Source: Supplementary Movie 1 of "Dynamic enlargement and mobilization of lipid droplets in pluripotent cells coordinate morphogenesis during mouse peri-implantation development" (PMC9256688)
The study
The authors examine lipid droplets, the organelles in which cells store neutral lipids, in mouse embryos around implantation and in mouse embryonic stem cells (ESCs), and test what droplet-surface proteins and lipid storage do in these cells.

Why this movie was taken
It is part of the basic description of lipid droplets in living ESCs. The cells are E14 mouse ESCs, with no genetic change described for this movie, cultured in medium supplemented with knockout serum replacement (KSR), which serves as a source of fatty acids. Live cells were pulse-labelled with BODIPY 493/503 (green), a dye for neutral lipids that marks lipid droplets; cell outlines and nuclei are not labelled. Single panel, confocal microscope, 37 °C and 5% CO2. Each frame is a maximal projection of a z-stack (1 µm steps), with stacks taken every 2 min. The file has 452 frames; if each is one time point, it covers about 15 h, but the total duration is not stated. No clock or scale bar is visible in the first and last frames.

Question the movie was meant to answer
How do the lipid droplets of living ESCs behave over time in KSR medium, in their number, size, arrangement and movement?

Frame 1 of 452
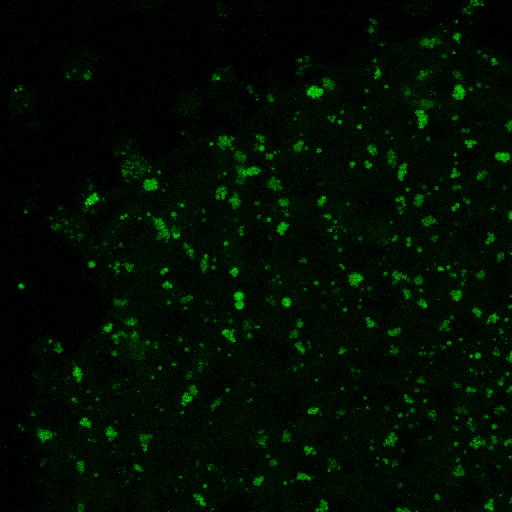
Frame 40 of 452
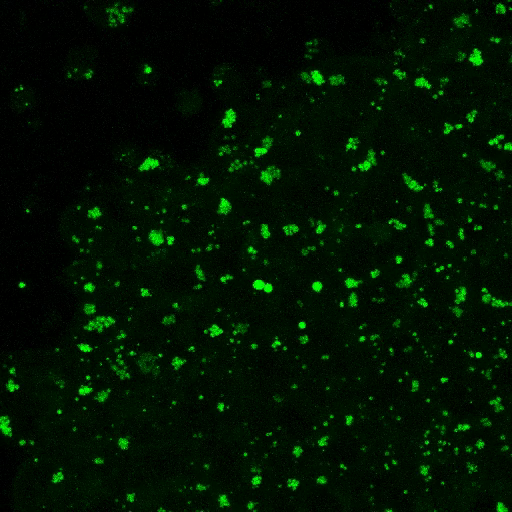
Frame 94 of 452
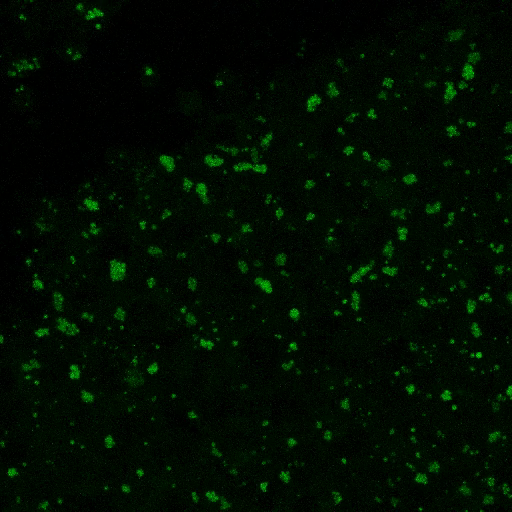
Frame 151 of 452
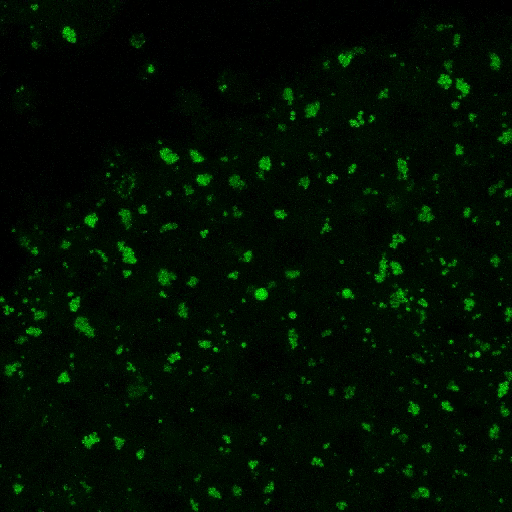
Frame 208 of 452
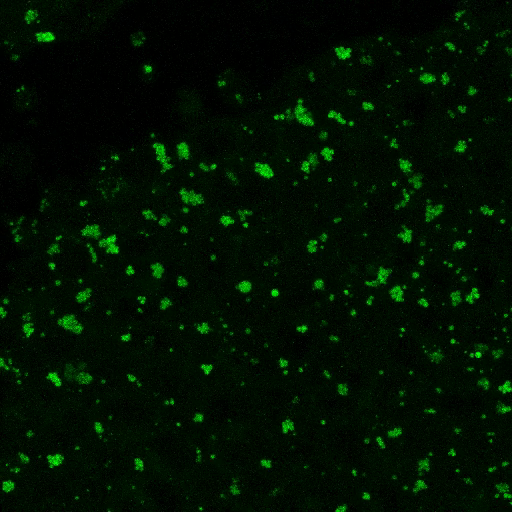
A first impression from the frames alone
One touching droplet pair becomes one by gradual donor-to-acceptor lipid transfer, not sudden coalescence. Seen: two smooth bodies of nearly equal width stay in contact for hours. The smaller shrinks while still attached (near 0.9 of its partner's width at first, about half by frames 126-132), and a single round body of about 1.2 times the original larger width remains. The final width is about what conserved volume predicts. Known: in other cells CIDE-family proteins drive slow, directional transfer at droplet contacts, whereas plain coalescence rounds up at once. Inference: ESCs have a CIDE-like or pressure-driven exchange route that acts at very few contacts. This is the only convincing fusion in the movie, although many clustered droplets stay packed together for hours.

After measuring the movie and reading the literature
Two touching fat droplets merge by slow transfer
In one pair of touching fat droplets in living mouse embryonic stem cells, the smaller one slowly empties into the larger over about four hours, and this is the same pair the authors show in their Figure 2b.

What cannot be shown comes first. The z-stacks are not available, so lobe volumes assume spheres. CIDEA is not labelled, so its presence at this contact is inferred. Fusions were not exhaustively counted, so I do not keep the claim that this is the only one, or that the route acts at few contacts.

Lipid droplets may coalesce at once, or CIDE proteins may hold two together while lipid leaks from the smaller to the larger. In the 1 of 1 pair measured, the second is seen. In side-by-side views the smaller radius fell from 4.49 px (frames 1-20) to 2.84 px (131-142, three frames), while the larger rose from 4.87 to 5.74 px; the ratio passed through 0.92, 0.75, 0.67 and 0.49. One round body remained at 6.1-6.2 px, 1.25 times the first larger radius against 1.21 expected. A lone neighbour stayed at 4.41-4.69 px. Excluding saturated frames strengthens the shrinkage (rho -0.84, n=47) and leaves the summed cubes flat (rho -0.06).

Some measurements are less tidy. Over frames 1-66 the donor shows no net trend and the sum rises, because frames 41-56 are over-bright. Frames 67-96 alone are not significant. Over 97-142 the donor clearly shrinks, but the sum drifts up (p=0.08). On synthetic pairs the fit underestimates the larger of two near-equal droplets by 0.25 px. Conservation therefore holds only within about 15%. The pair is followed by eye through every frame from 65 to 100, except for a near-eclipse around 78-81.

The paper already reports this. Its text describes docking and slow fusion through lipid transfer over about 4 h, citing Fig. 2b and this movie. Matching positions identifies Fig. 2b as frame 17, score 74.5 against an SD of 7.0, so it is the same pair. Supplementary Figs 1-3 show Cidea induction, CIDEA at droplet contacts, and knockout with docking- and transfer-mutant rescue.

The nearest independent paper, PMC4755750, shows the same CIDEA-driven process in brown pre-adipocytes; PMC9989828 measures it for Cidec in HeLa cells. What remains is a rough volume balance and a loss near 0.8 um3/h from one pair, by an approximate scale.

None of the three spheroid movies opened shows a completed event, but they were sampled by eye at 10 min intervals and are not a fair test. The figure's time labels do not map exactly onto 2 min frames. The first reader's description and mechanism were sound, but the finding is the paper's own.

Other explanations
1. Sudden coalescence, about 0.02: intermediate ratios 0.92, 0.75, 0.67, 0.49 over more than 100 frames speak against it. A fast merge of the last remnant is not excluded.
2. The smaller lobe slides behind, or is exchanged for another droplet, about 0.04: overlap happens at 78-81 and others pass, but shrinkage within frames 97-142 alone is significant and the partner grows. The z-stacks needed to exclude it are unavailable.
3. Independent loss of one and growth of the other, about 0.03: would balance only by chance; lone neighbour changes little. Conservation is only good to about 15%.
4. Bleaching, focus, saturation or display gain, below 0.02: brightness changes are real, but the trend is stronger in unsaturated frames. Part of the donor's apparent late shrinkage may be dimming or blur of a small body.

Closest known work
PMC9256688, source paper, opened: same movie, same pair, same reading, plus CIDEA genetics; left over here is only a volume balance. 
PMC4755750, eLife 2015, opened, nearest independent paper: CIDEA causes slow progressive loss of a donor droplet into an acceptor in brown pre-adipocytes and 3T3-L1 cells, also filmed every 2 min as maximum projections; differs in cell type. 
PMC9989828, Cell Reports 2023, opened: Cidec-mediated small-to-large transfer in HeLa cells with accelerating kinetics; median donor loss 1.12 um3/h (Cidec-EGFP) and 17.57 (untagged); differs in protein and cell. 
PMC3237475, FSP27 clustering then fusion, not opened (abstract).

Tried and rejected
Views where one lobe covers the other were dropped; free fits there give meaningless splits (e.g. 117, 161). A second fusion into the same droplet was considered from a brightness step at frames 269-272 (core 225 to 251, rest of field flat): no donor was seen, intensity clips afterwards and the tracker may have switched droplet, so no claim. A count of smooth large droplets gave 10-29 per frame but mixed in cluster members, so it was not used to count fusions. Exponential acceleration was not fitted: too few late frames.

